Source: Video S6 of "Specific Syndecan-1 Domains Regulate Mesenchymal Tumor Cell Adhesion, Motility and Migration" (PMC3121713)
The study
The authors make human fibrosarcoma (B6FS) and human malignant mesothelioma (STAV-AB) cell lines that stably carry full-length syndecan-1, a cell-surface proteoglycan, or truncated forms of it, each fused to EGFP. They test adhesion, chemotaxis, random movement, wound closure and gene expression.

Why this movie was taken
It is the control of the random movement assay for the mesothelioma line, STAV-AB cells carrying the EGFP vector without syndecan-1. Cells were seeded in a glass-bottom 12-well plate, left 6 h at 37°C, then filmed in normal culture conditions with a 10× dry objective, one image every 15 min over 16 h (65 images stated; this file has 64 frames). It is a single grey panel that looks like transmitted light; the contrast method is not stated and no fluorescence channel is shown. No clock or scale bar is visible. In the assay, 20 cells per line were tracked for total path length and final displacement.

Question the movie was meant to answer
How do individual control cells move over 16 h, in path length and net displacement, as a reference for the syndecan-1 lines?

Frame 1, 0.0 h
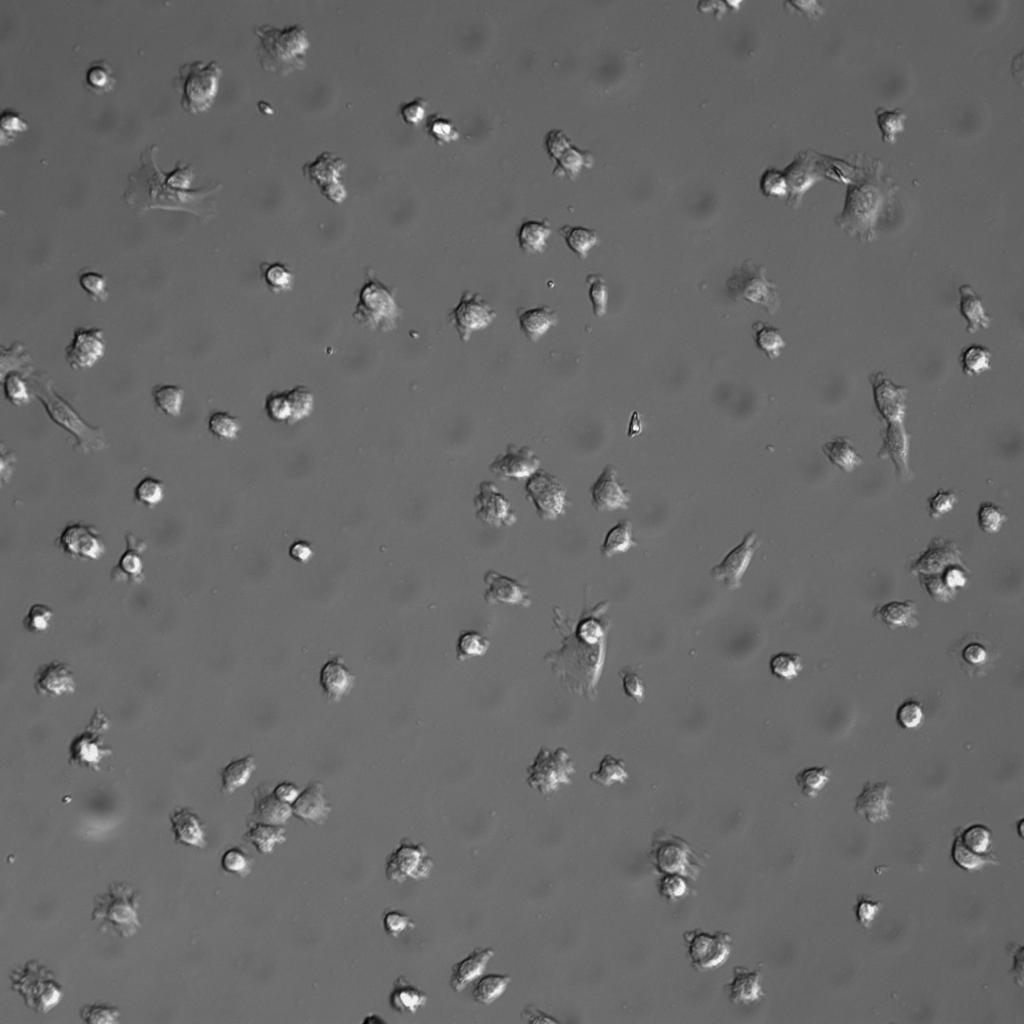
These are human mesothelioma cells, each an independent crawler on glass. A crawling cell normally pushes its front out by polymerising actin, anchors it through integrins to adsorbed matrix, and pulls its rear in with actomyosin. Syndecan-1, through its heparan sulfate chains and core protein, can tune adhesion and growth-factor signalling in that cycle. These control cells carry EGFP alone, so they keep whatever syndecan-1 they make themselves and provide the baseline. With no imposed gradient or wound, path length will report how much a cell moves, and net displacement how well it keeps a direction.

Six hours after seeding, the population is still spreading, and unevenly. Many cells remain compact and strongly shaded, which in this relief-like contrast suggests thick bodies with little footing. Others have ragged margins all round, probably short protrusions, ruffles or blebs without one dominant front. A few are well spread: a broad, thin cell with pointed extensions near the upper left, and a spindle-shaped one at the left edge, which has an axis but no direction yet provable. Most cells stand alone with open glass around them, though pairs and small clusters exist, either reattached clumps or recent divisions. One frame cannot show movement, or whether the roundest cells are poorly attached, dividing or dying.

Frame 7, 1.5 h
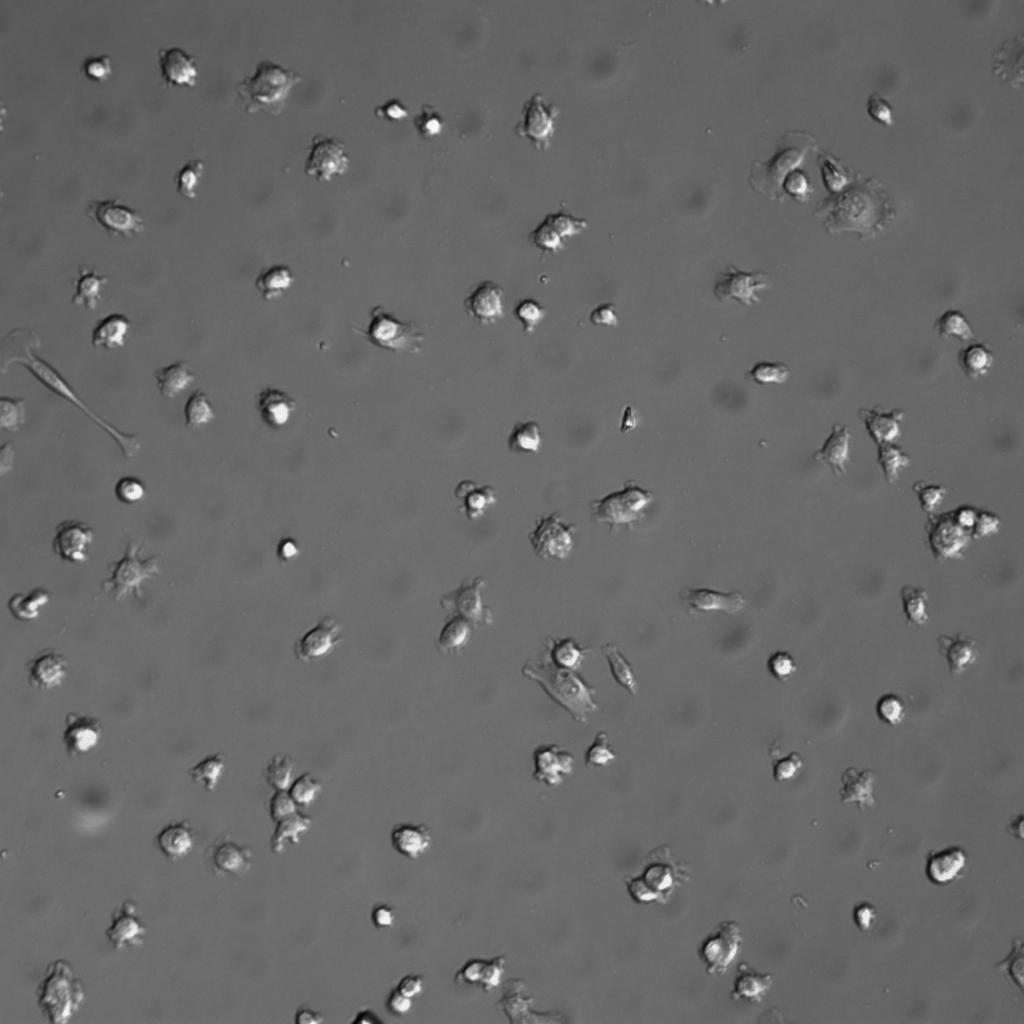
The cells now show themselves motile but poorly persistent: they extend, let go and re-extend, so path builds up faster than displacement. The spindle-shaped cell right of centre draws in its tail within about half an hour, briefly rounds up, then lengthens along a new axis, ending only about a body length from its start. Probably its old adhesions released under actomyosin pull before actin-driven protrusion took hold elsewhere.

The spindle at the left edge does the opposite. Both its ends hold, a fan at one and a small foot at the other, while the body thins between them and edges toward the fan, suggesting rival fronts in a tug-of-war.

My earlier "still spreading" was too simple. The broad upper-left cell withdraws its extensions, becomes a compact oval and parts from its neighbour, so footing is reversible. Many cells remain compact and ragged, probing without committing, and some of the round ones barely move. I see no clear division.

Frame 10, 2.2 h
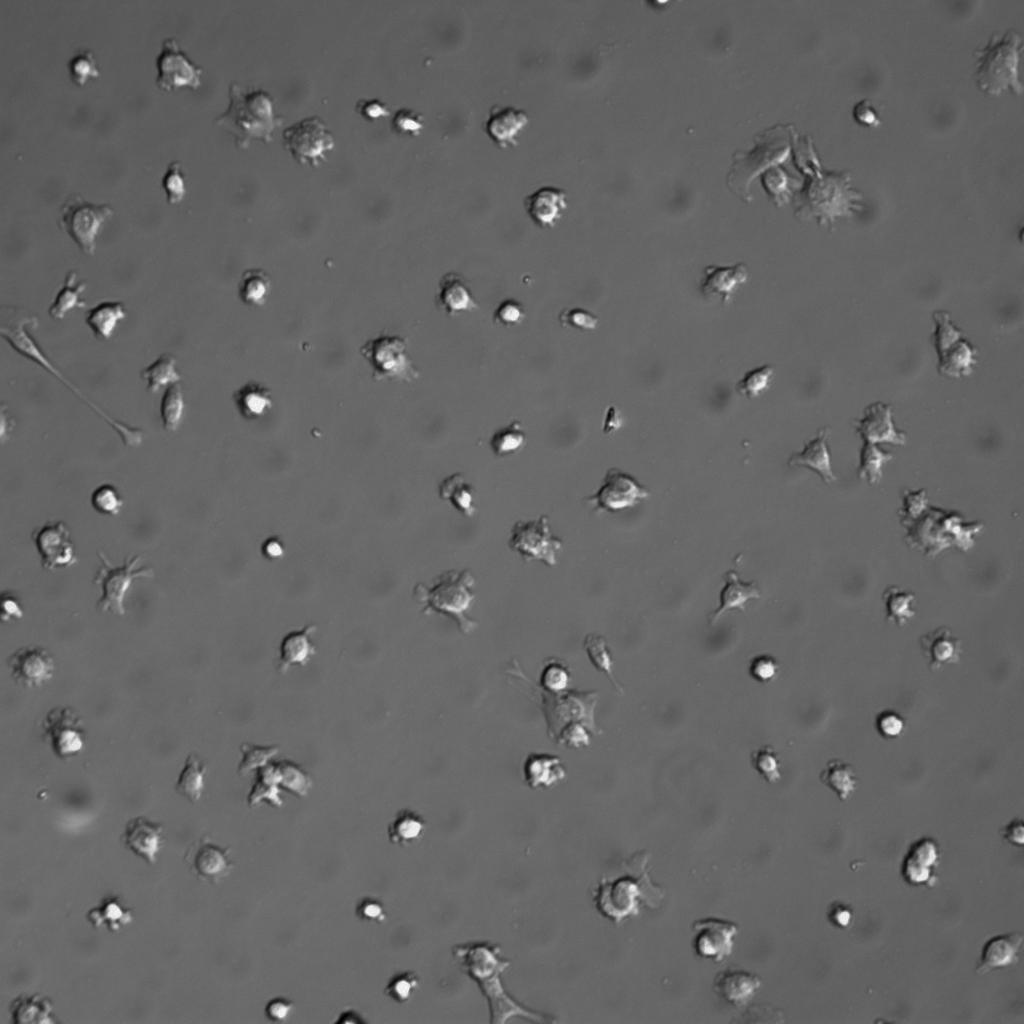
The cells are now meeting more than travelling, and their contacts seem to tolerate crowding. At mid-field, two neighbours become one many-armed outline; at the right edge, another pair closes up. Overlap or adhesion is likelier than fusion, which this contrast cannot exclude. In the clusters at the right and upper right, the rounded cells become flatter and more ragged, probably gaining footing.

The right-of-centre spindle shortens again, then sends out three points instead of two. It has moved less than a body length, further support for release and re-extension. The oval cell near the upper left likewise regains a broad front and tail.

The left-edge spindle stretches further: its body advances toward the fan while its foot creeps the other way, strengthening the tug-of-war reading. Debris and several round cells shift together, so that shared offset is field drift, not migration. A large oval outline at lower right becomes two-lobed. At 0 h it was plainly a round cell lying against a crescent-shaped one, so these lobes are most simply the same two overlapping cells, not a division.

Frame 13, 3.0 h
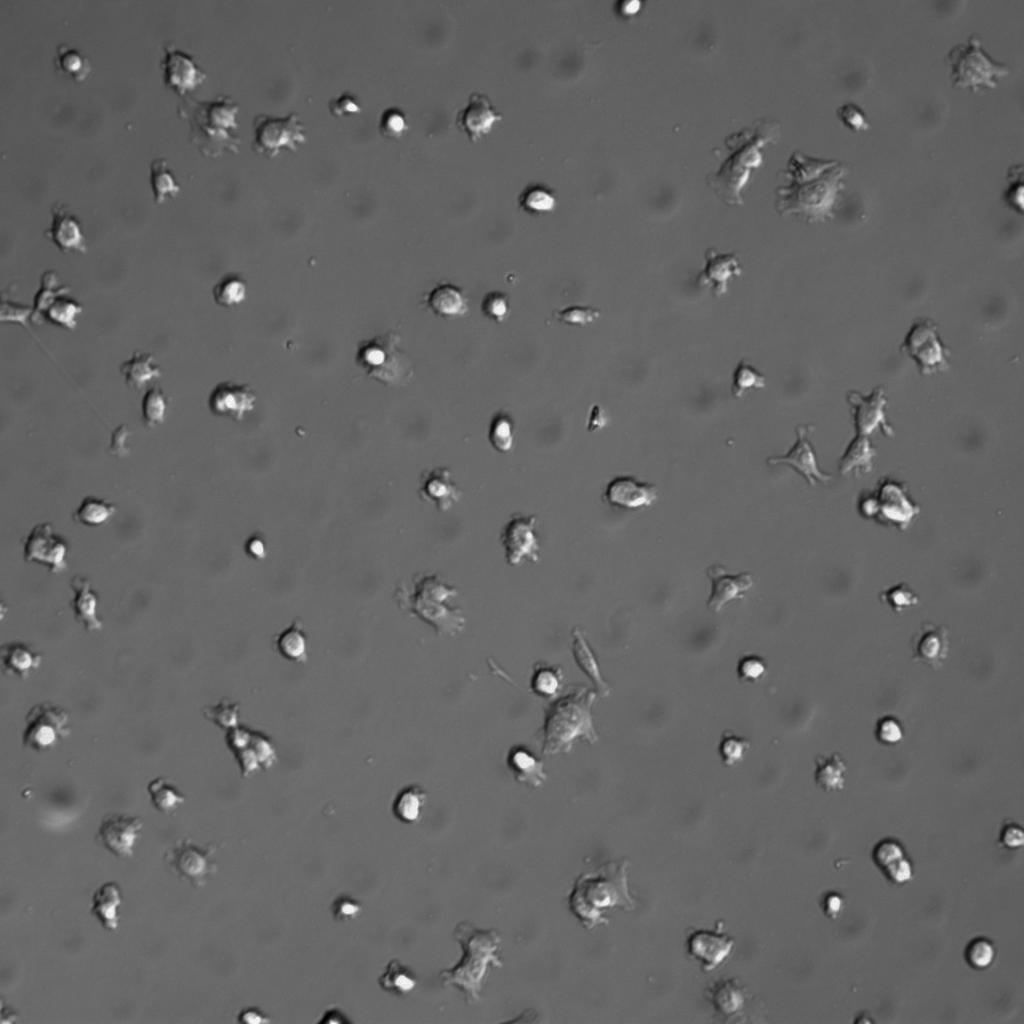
Retraction, rather than new protrusion, dominates this interval, and the left-edge spindle's tug-of-war now resolves. Its body gathers at the fan, next to two neighbours, while the connecting shaft thins to a barely visible thread that still runs to the foot. Allowing for field drift, the far foot stays almost where it was, so its adhesions probably outlasted the pull, and it remains tethered. The broad cell below mid-field likewise draws away from a long process, leaving a small forked piece on the glass. Firm rear adhesion like this could slow net travel.

Contacts prove temporary too: the upper-right cluster splits into an elongated cell, with a round neighbour now overlapping it, and a broad, ragged one. My suggestion that the right-hand cluster was gaining footing did not hold, since it contracts into a compact mass with rounded lobes. Separate small round cells had joined it by 1.5 h, so some lobes are probably those cells rather than blebs.

The two-lobed outline at lower right loses its cleft, then regains it as two smooth halves, as two overlapping round cells would when they slide over each other. A nearby oval cell rounds up late, from mitosis or simple detachment.

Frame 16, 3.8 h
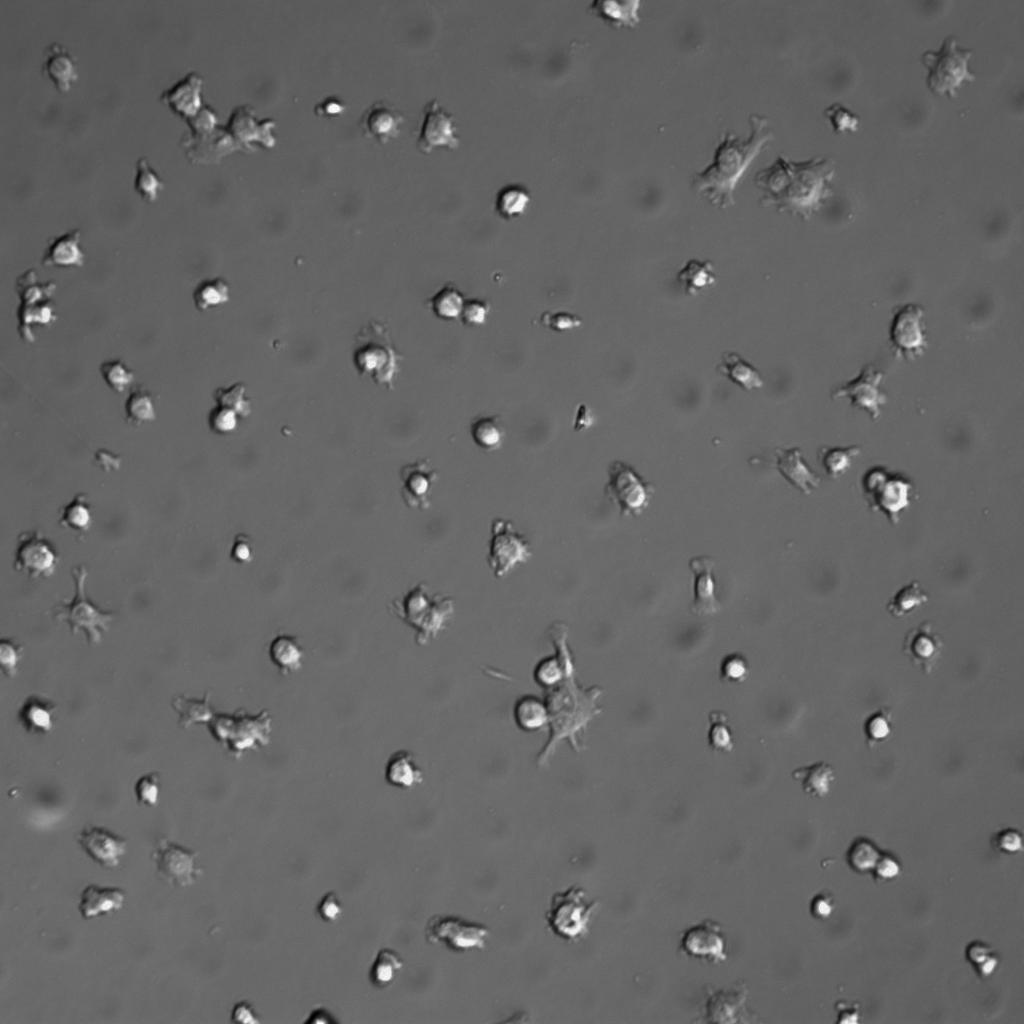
The population may now be adding cells as well as moving them. At lower right, a smooth round cell elongates by 3.5 h and becomes two small adjoining bodies, which fits mitotic rounding and cytokinesis, although fragmentation or blebbing remains possible. The two-lobed pair nearby also parts into two round cells, but it began as two overlapping cells, so this is separation and adds none.

The left-edge spindle has retracted its fan side, yet its distant foot stays on the glass, changes shape and shifts by about its own length farther from the parent, beyond the field drift. A very thin thread still runs to it, so it is not yet cut off. Moving outward against that pull makes it look less like a passive anchor and more like a process with its own working actin.

Elsewhere, contraction and regrowth continue side by side: two broad cells near the bottom become compact, while a cell at the left sends out a long process. Beside the broad central cell, a ragged neighbour moves along one flank and rounds up, while a small spindle slides in from the other side until it lies against the round cell there, so contact allows movement.

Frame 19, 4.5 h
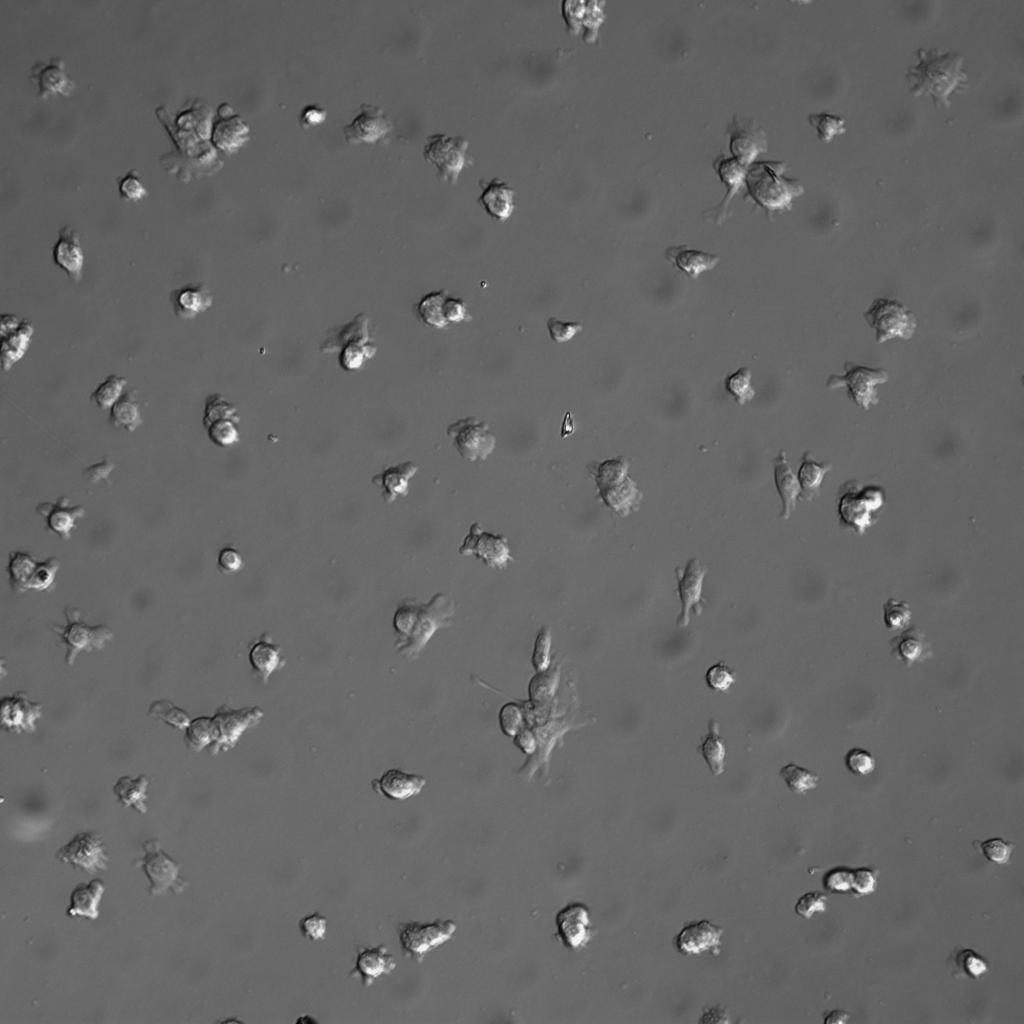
Several compact cells are gaining footing, so the stalled round fraction is not simply dead. At mid-field, a smooth round cell grows a thin skirt on all sides, then flattens into a broad ragged disc. Actin-driven spreading over new adhesions probably does this, with no front yet chosen. Focus also sharpens at the end, but the skirt was already present.

Against the broad central cell, the lower rounded neighbour is a smooth sphere at 4.0 h, becomes irregular, and is two adjoining ovals by 4.5 h. Mitotic rounding followed by division fits well, though no chromosomes are visible. The two bodies stacked above it are not daughters: they are the round cell that was already there and the spindle that came to lie against it, now rounded and lengthening again. The small lower-right pair I suggested were daughters now shares one compact outline, which favours blebbing or overlap.

Contacts keep reversing: the two upper-right cells contract and then touch again, and the elongated one shows two bodies, most simply because the round cell it had overlapped is emerging. The distant foot persists, still changing shape at the end of its thread.

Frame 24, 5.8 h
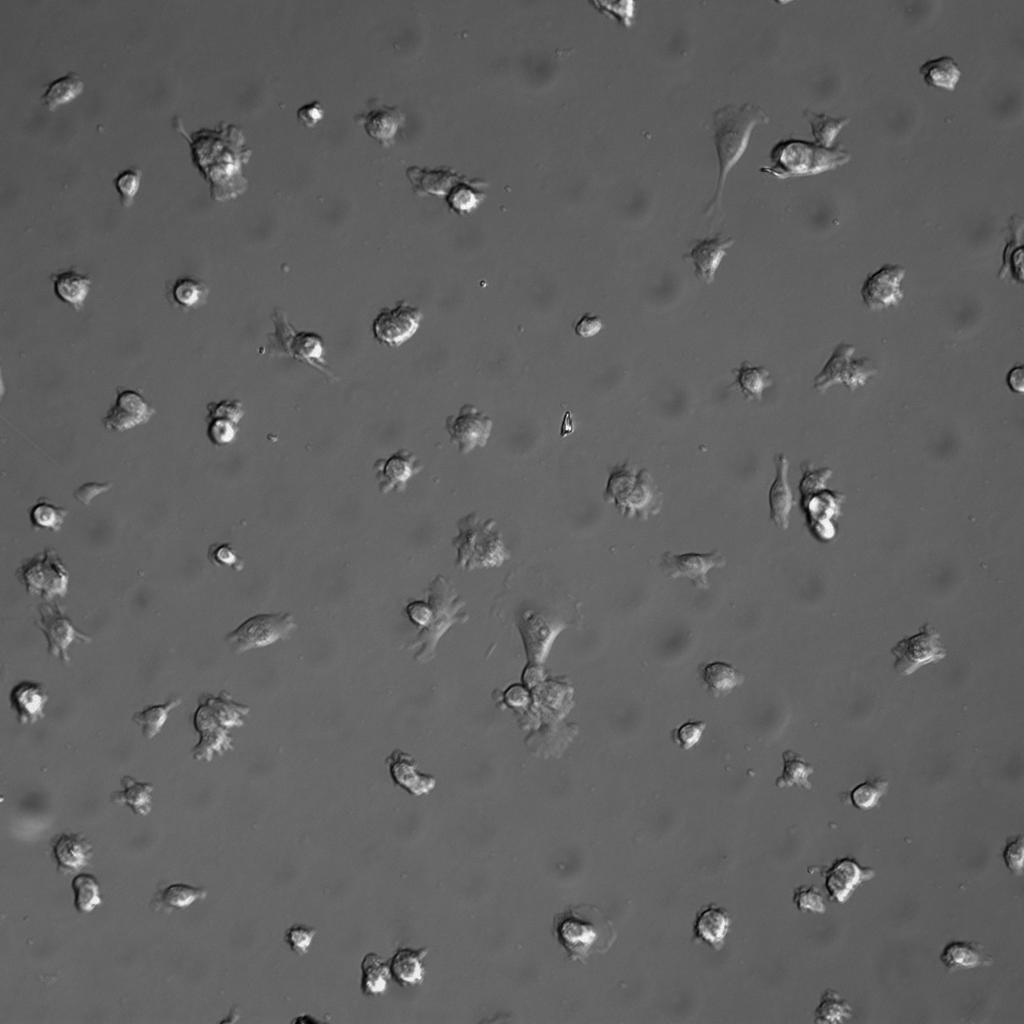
Contact can give a cell direction, but seldom for long. In the upper-right group, the thin member spreads a broad fan and pulls free with a long tail. Its larger partner crawls the other way, passing over a splinter that stays nearly in place and ends at its rear, then meets a new neighbour. From the central cluster, one cell likewise advances a wide, thin lamella, its rear still tethered.

The isolated spindle right of centre instead shortens, spreads and re-extends at right angles within about an hour, gaining little displacement.

The left-edge cell's distant foot stays on its thread to 5.0 h, but from 5.2 h the thread ends short of it, so the foot is now free. It becomes a crescent and keeps shifting by about its own length while nearby debris stays still. This strengthens the active-fragment idea; elsewhere, cells stripped of their nuclei can still polarise and crawl (PMC7500557).

Two-bodied outlines remain poor evidence of division: both paired cells near the bottom right and bottom centre regain one compact outline. Each began as two touching cells, so they are probably riding over one another. The bottom-centre one now bears a smooth, thin dome, a large bleb or lamella.

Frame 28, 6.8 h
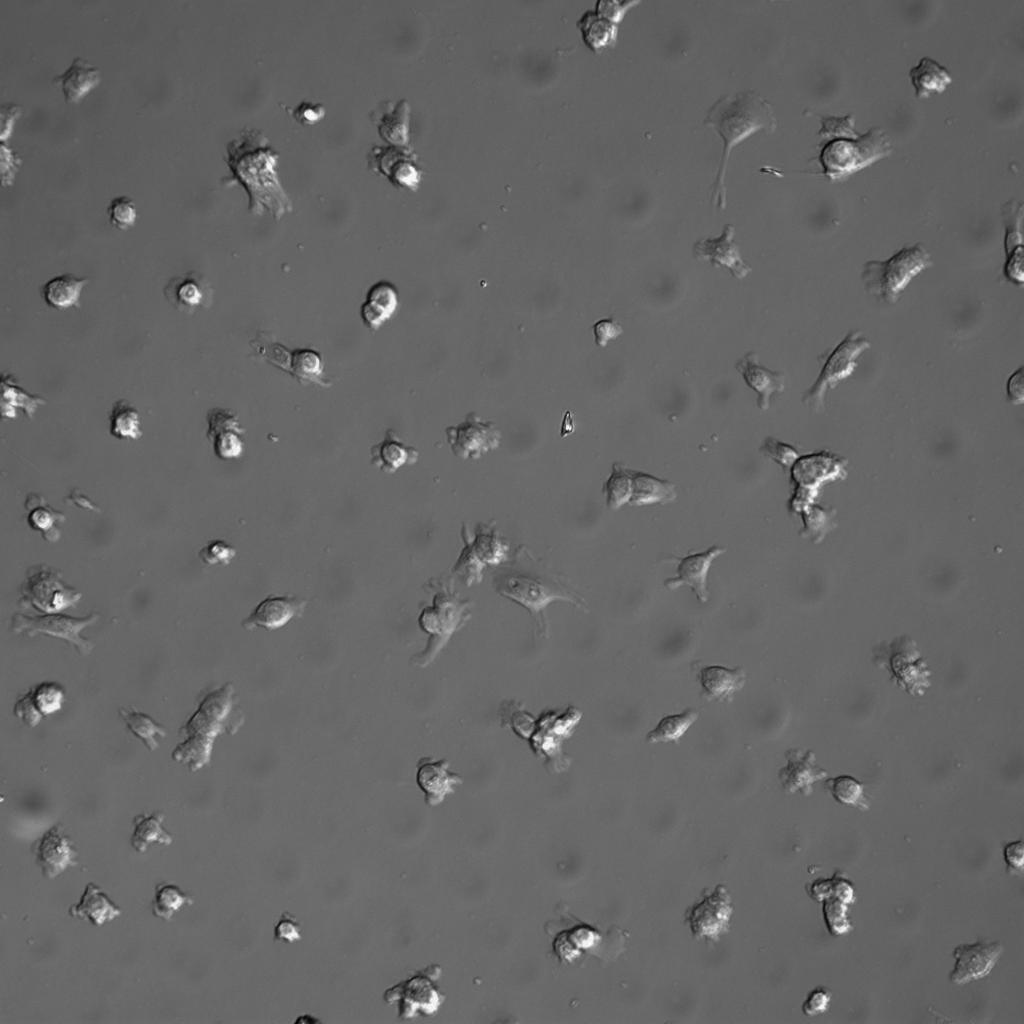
Rear release now looks like a main brake on travel, and freeing the rear does not guarantee direction. The central cell loses its tether between 6.0 and 6.2 h, gathers into its front, then respreads on a rotated axis with new points, gaining little distance. Release probably let actomyosin tension collapse its polarity. The fan-shaped upper-right cell widens its lamella, but its foot holds, so its front barely advances. Its former partner keeps its direction, moving roughly a body length while the splinter stays behind on a thread, probably a retraction fibre stuck to debris.

Cells can also move while piled together: the broad upper-left mass, where three cells had converged by 4.5 h, spreads all round, then concentrates its protrusions on one side and shifts that way as a unit. Individual tracks cannot be followed inside it.

The freed foot contracts and re-extends but ends smaller, with little net travel, so it may be running down. The bottom-centre outline shows two bodies again, as expected of two overlapping cells.

